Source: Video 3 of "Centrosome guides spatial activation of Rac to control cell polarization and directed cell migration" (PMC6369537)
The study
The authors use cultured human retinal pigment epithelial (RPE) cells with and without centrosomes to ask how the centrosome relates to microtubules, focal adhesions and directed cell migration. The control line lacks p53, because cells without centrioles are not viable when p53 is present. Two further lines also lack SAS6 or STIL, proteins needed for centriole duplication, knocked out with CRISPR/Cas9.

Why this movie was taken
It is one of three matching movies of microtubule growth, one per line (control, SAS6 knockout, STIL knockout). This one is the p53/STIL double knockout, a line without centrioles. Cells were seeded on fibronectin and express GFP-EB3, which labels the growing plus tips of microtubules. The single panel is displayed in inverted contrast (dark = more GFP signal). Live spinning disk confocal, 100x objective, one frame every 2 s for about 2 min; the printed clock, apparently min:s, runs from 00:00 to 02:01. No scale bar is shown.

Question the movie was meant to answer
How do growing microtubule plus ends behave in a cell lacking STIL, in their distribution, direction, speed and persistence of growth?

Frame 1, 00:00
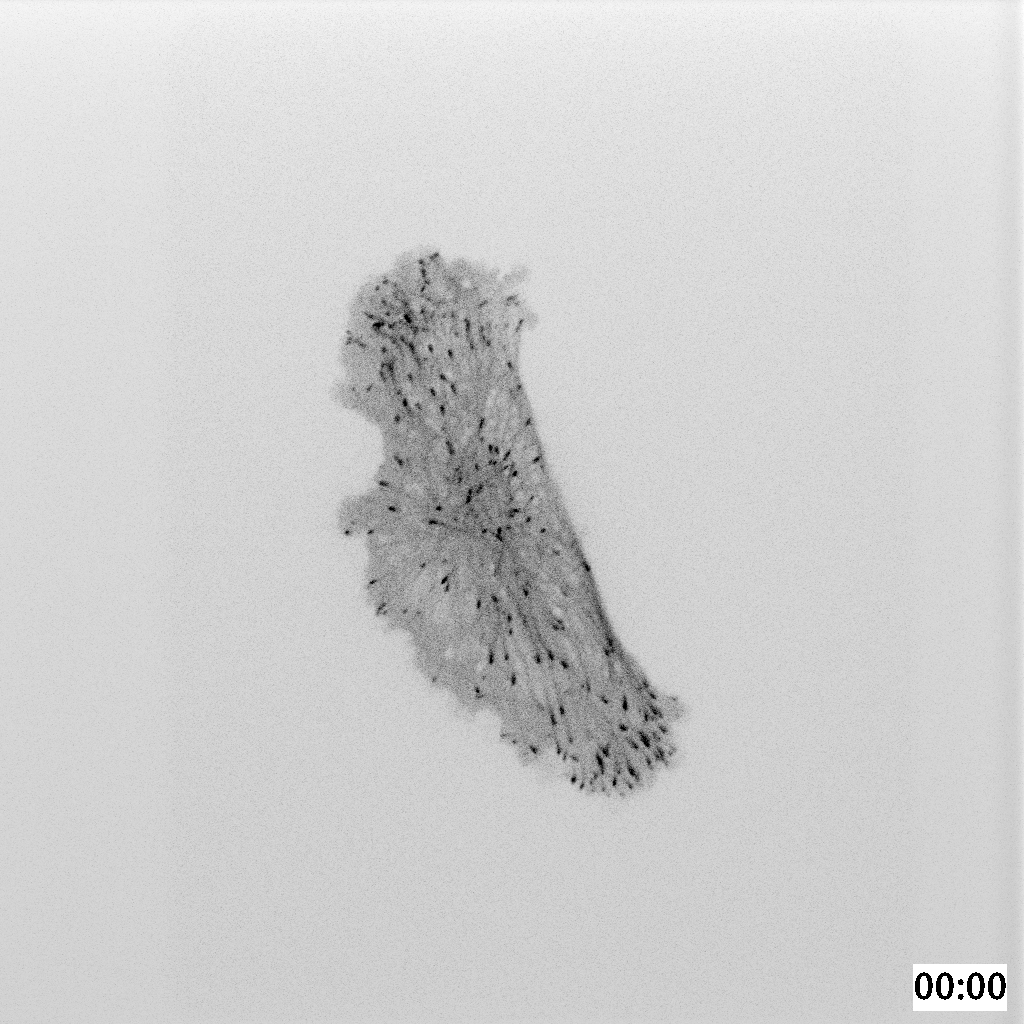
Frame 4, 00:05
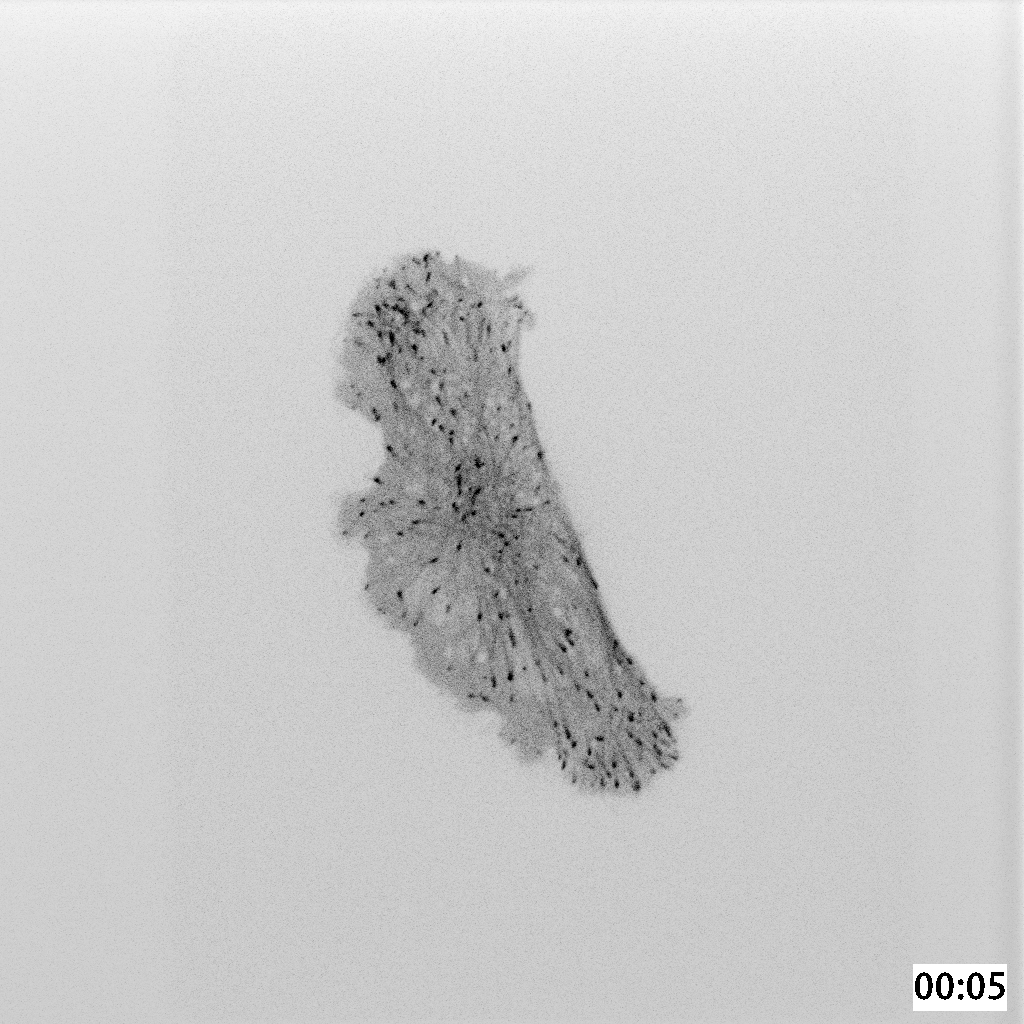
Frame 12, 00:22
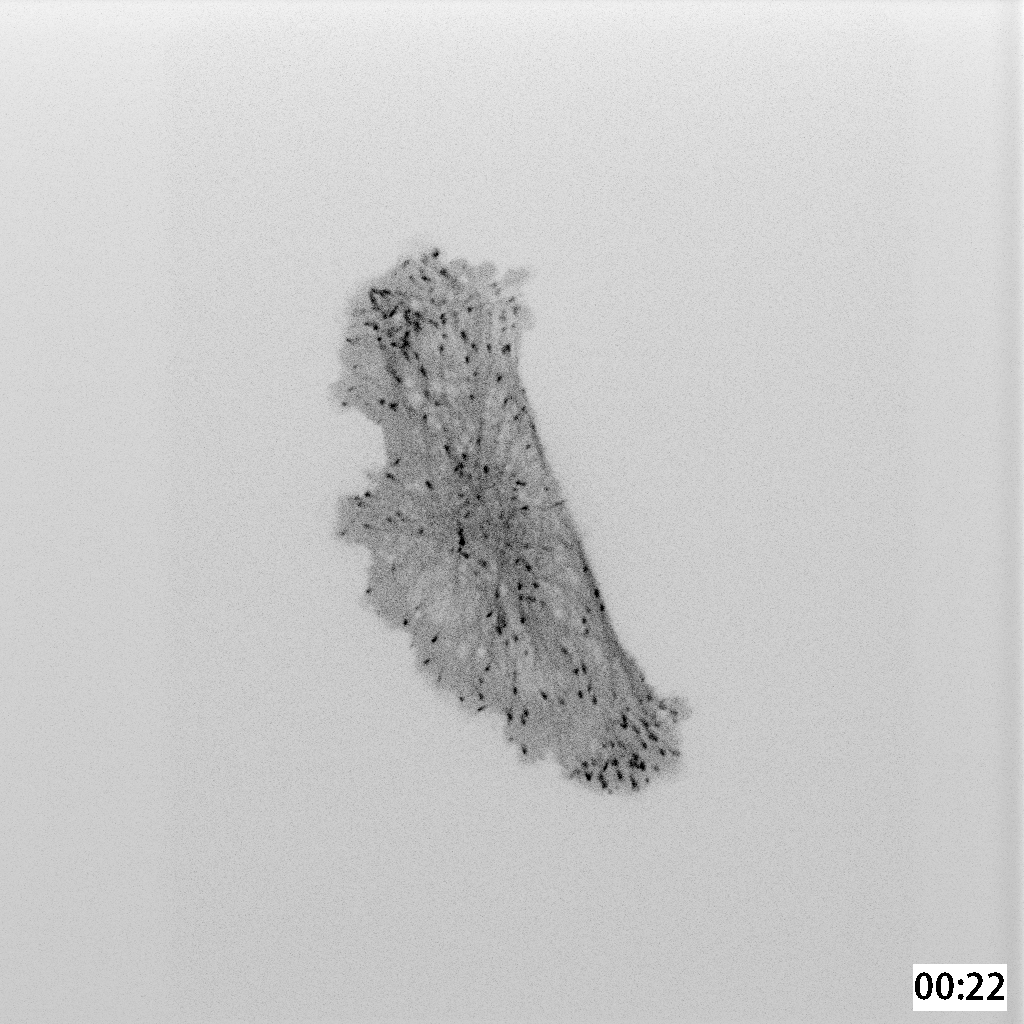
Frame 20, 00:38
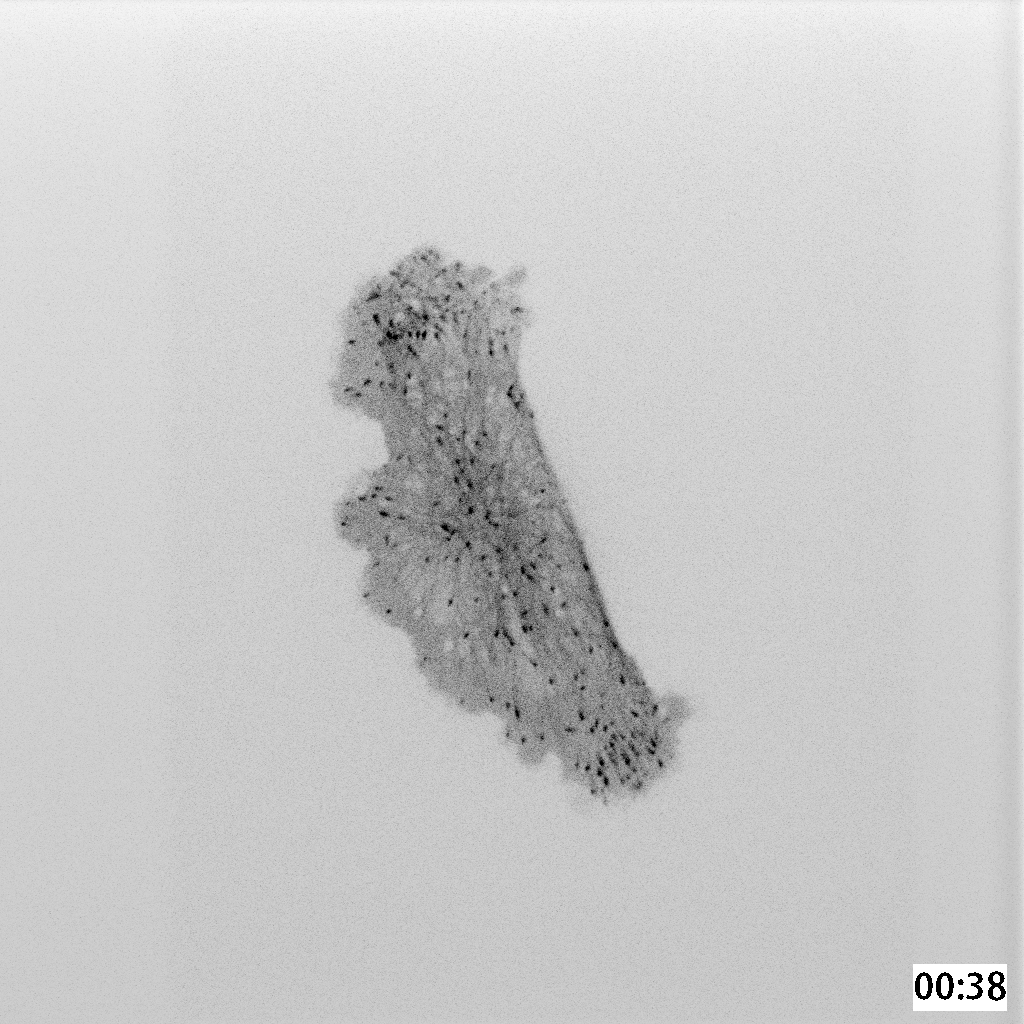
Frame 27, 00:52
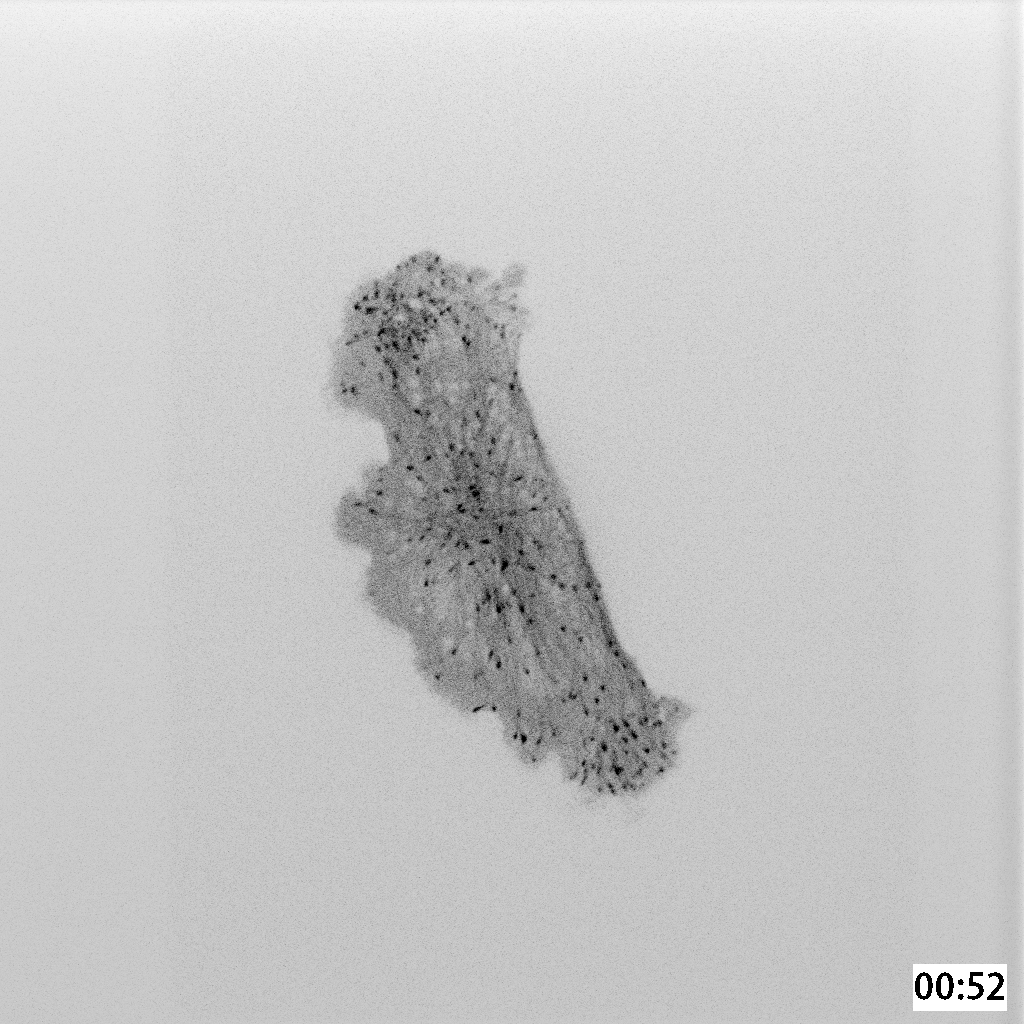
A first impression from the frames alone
One growth episode looks too short to carry a plus end from the focus to the cell ends, so much of the crowding there may come from local rescue or regrowth. A comet advances about two-thirds of its length per 2 s early on and is followed for about 10–12 s, so it covers only a few comet lengths. The lower tip and upper lobe lie many comet lengths from the focus. The lower tip nevertheless stays crowded as growth slows. Inference: most ends in the tips probably restart near there (rescue, or nucleation on existing microtubules), and arrival in one run from the focus is unlikely to be the main supply. This revises the arrival-based reading in my notes.

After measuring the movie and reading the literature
Microtubule growth restarts near one cell end
In one human cell without centrioles, single growth spurts of microtubules are mostly only a few micrometres long, and more growing tips move through the crowded lower end than flow into it, so a large share of them must first appear close to that end.

Growing microtubule ends crowd the lower tip and upper lobe of this one STIL-null cell. The first reader argued that one growth episode is too short to reach there from the central focus, so most ends restart locally.

What cannot be settled: EB3 marks only growth, so rescue, pause and resumption, and new nucleation look alike. A z-stack would be needed to exclude ends moving into focus.

The length claim holds. Using the Fig 2C scale, the lower tip is 27 um from the focus and the lobe 22 um. Of 765 linked tracks the median run is 1.6 um, 90% are under 5.2 um and one exceeds 14 um; mean duration is 11-17 s. The authors' means imply about 2.8 um per episode. None of 98-113 tip tracks began at the focus, but such a trip would outlast the movie, so I give that zero little weight.

Local supply is supported at the lower tip. Tracks first seen inside it number 80 of 98 even with generous linking. Alone this is weak: with crowding and slowing, synthetic cells fed only from the focus give 32-51% false starts. A better measure is flux, comet density times outward speed, which broken tracks do not inflate. It is 18-20 comets/min along the body and 32 at the tip, 1.68-fold (1.46-1.92), and exceeds 1 at four of four thresholds, barely at the highest. One shift of the assumed focus removed the rise in the last fixed bin because the peak slid one bin inward. Flux rose in none of seven arrival-only simulations, including ones with halved tip speed. Neck and tip comets have similar brightness and width, weak evidence against a focus artefact. Flux requires about 40% net local gain; corrected counts suggest 63-74%. So 'most' is likely but not shown. The upper lobe has many apparent starts (107 of 124) but little flux gain, and is not established.

Other movies: control and SAS6 cells have equally short runs relative to their length, but flux falls toward their ends, and fewer tracks start there (17 of 41; 20 of 31 and 24 of 40). The local gain therefore repeats in neither, and no centriole effect can be claimed.

The paper plots short growth without this conclusion. Short runs, almost no centrosome-to-edge growth and dense growth at the margin are published for 3T3 cells, half lacking an active centrosome (PMC6698575). What remains new is a flux test in one acentriolar RPE cell: a new case of known behaviour.

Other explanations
1. One-run arrival from the focus as main supply. For: runs of up to 14 um exist; the movie is too short to see a full trip. Against: flux rises outward; short mean run. 0.04.
2. Broken tracks mimic starts. For: explains up to half of true arrivals. Against: cannot raise density x speed; 0 of 7 simulations rose. 0.1 as full explanation.
3. Pile-up by slowing or narrowing. For: the whole cell slows over time. Against: projected speed into the tip barely changes (9.1-9.7 to 8.9 um/min), and halving tip speed in simulation still gave ratios 0.43-0.64. 0.04.
4. Ends rising or sinking into focus at the thin tip. For: single optical plane. Against, weakly: comet brightness (neck 48-52, tip 45-46) and width (27-28 versus 26-28.5) show no blurred neck population; no rise in the control tail. Fully out-of-plane ends remain invisible. 0.12 as main cause.
5. Rescue or resumption versus new nucleation: not separable. Births within 5 px of a tip death: 16 in 2-20 s, 5 in 20-40 s, which fits brief pauses or tracking breaks; no delayed wave behind deaths.
6. Second organising centre in the upper lobe: score 2.4-3.3 is inside the shuffled null (95%: 3.3-3.4); main focus 6.7 against 2.6. Not supported.

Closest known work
Nearest, opened (passages): PMC6698575, 3T3 fibroblasts with EB3-RFP at 2 s, half without an active centrosome. Same: episodes of 5-6 um within 30 s, far shorter than the cell radius; almost none goes from centrosome to edge; growing ends increase toward the margin; peripheral growth foci; edge rescue invoked. Left as new: a STIL-null human RPE cell, and a flux test showing local net gain at one cell end.
PMC5962052 (opened, passages): LLC-PK1 data and Monte Carlo; rescue keeps ends near the edge. Radial centrosomal model.
PMC5898915 (opened, passages): centrinone-treated endothelial cells, plus-end growth and comet density unchanged; no start map seen.
PMC9307276 (opened, passages): acentriolar RPE1 can form one compact centre after AKAP450/CAMSAP2 loss; about foci.
PMC4962100 (abstract only): EB1 dynamics differ by cell type and region.
Komarova 2002 and Mimori-Kiyosue 2005: cited in opened papers, not opened.

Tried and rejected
Start counts as proof: rejected; arrival-only simulations give 0.31-0.77 false starts once dropouts and crowding are added. Absence of tip tracks from the focus as proof: rejected; the trip outlasts the movie. My earlier 70-80% estimate: widened to 63-74% after the crowded simulation. Second centre in the upper lobe: within null; a lower-tip centre is borderline (4.1-4.3 against 95% null 3.9-4.0). Rescue signature: no clear delayed excess. Slowing pile-up: too small. Blurred neck comets: none seen. Repeated or spliced frames: frame differences steady at 13-15. Kymographs: too crowded to decide alone.

